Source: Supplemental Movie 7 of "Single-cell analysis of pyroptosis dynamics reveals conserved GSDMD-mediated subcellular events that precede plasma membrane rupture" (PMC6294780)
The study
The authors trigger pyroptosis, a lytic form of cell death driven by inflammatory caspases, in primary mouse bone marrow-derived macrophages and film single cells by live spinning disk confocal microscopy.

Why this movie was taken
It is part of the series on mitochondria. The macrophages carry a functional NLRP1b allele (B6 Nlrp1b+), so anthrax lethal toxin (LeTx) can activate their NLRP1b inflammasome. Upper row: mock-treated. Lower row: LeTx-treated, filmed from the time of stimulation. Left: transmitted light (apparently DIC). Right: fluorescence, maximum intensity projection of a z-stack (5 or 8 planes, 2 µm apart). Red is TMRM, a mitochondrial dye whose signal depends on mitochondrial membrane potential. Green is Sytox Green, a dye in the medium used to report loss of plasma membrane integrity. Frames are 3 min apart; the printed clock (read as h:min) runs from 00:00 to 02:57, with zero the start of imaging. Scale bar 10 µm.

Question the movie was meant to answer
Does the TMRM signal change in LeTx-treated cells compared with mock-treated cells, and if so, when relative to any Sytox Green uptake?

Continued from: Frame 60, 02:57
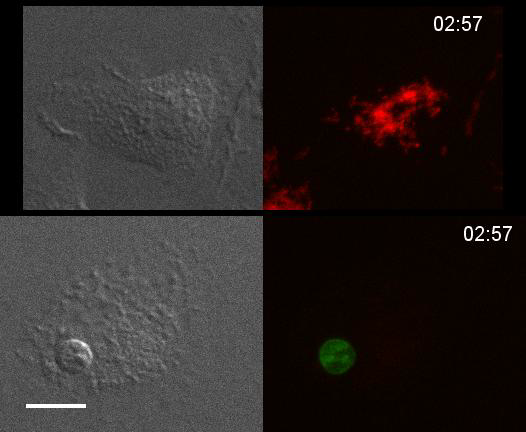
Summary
Respiration charges healthy mitochondria, which hold TMRM, while an intact plasma membrane excludes Sytox Green. From other work, LeTx activates NLRP1b and caspase-1 (PMC7483925), which cleaves gasdermin D into a pore-forming fragment; none of these molecules is imaged here. For about 1.5 h the LeTx-treated macrophage behaved as a living cell, repeatedly rearranging long, polarised mitochondria. It flattened by 01:15–01:30 and carried a vacuole-like body from 01:27. TMRM fell to about half at 01:36, was a faint haze by 01:39 and never recovered; at 01:39 the cytoplasm also turned granular. The nucleus became a sharply edged disc by 01:51. Sytox Green was doubtful over it at 01:42, faint but clear at 01:45, then rose for more than an hour and was slowing, but still climbing, at 02:57. The dead cell stayed spread, with coarse cytoplasm and a whole nucleus. Gasdermin pores passing ions before much dye probably explain this sequence, but the movie cannot show that. The mock-treated macrophage kept reversing direction, with bright TMRM and no Sytox Green, through 02:57.

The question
Yes, TMRM changes: the LeTx-treated cell loses nearly all of it, while the mock-treated cell retains its signal. The loss begins between 01:33 and 01:36 and is almost complete by 01:39. Sytox Green is first detectable at 01:42–01:45, about 6–9 minutes after the first clear drop and 3–6 minutes after TMRM is nearly gone. The movie answers the order clearly for this one pair of cells, but the lag spans only one or two frames after the near-complete loss. The study's FlaTox TMRM movie and LeTx Mitotracker movie each show a similar order in one cell, with dye loss about 3 minutes or less before clear nuclear Sytox Green. It answers only partly for the population, and it does not establish cause. Sytox Green detection has a threshold, so small pores could have opened earlier, and plasma membrane depolarisation could itself lower TMRM. The mock cell's retained signal argues against general bleaching or phototoxicity.

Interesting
1. The mitochondria stayed long and networked until TMRM fell, so fragmentation did not visibly precede depolarisation. In the study's Mitotracker movie, another LeTx-treated cell's network broke into round spots just as the dye signal fell, so shape and potential may fail together. Fairly sure for this cell up to 01:33; the dye loss hides later shape. A potential-independent matrix fluorescent protein, alongside a plasma membrane voltage reporter, would show both later shape and the source of the TMRM loss.

2. The nuclear rim stood out from 01:39, just before Sytox Green was detectable, and became a sharp disc by 01:51, as faint dye was entering. At 01:24 a fainter rim was about 7 µm wide, against about 6 µm later, so the nucleus may have shrunk or rounded up. Ion and water fluxes, or cytoskeletal loss, could release it from being flattened. The timing is fairly sure, the mechanism a guess. Film a nuclear envelope marker and an actin reporter, with and without gasdermin D.

3. Nuclear Sytox Green rose for over an hour, while the cell stayed spread without visible ballooning; a thin membrane balloon could go unseen without a membrane label. Entry may be restricted, or chromatin may become accessible slowly. The slow rise is clear, its cause uncertain. Compare detergent-permeabilised cells, dyes of different sizes, and cells lacking NINJ1, which other work links to late membrane rupture (PMC10307626).

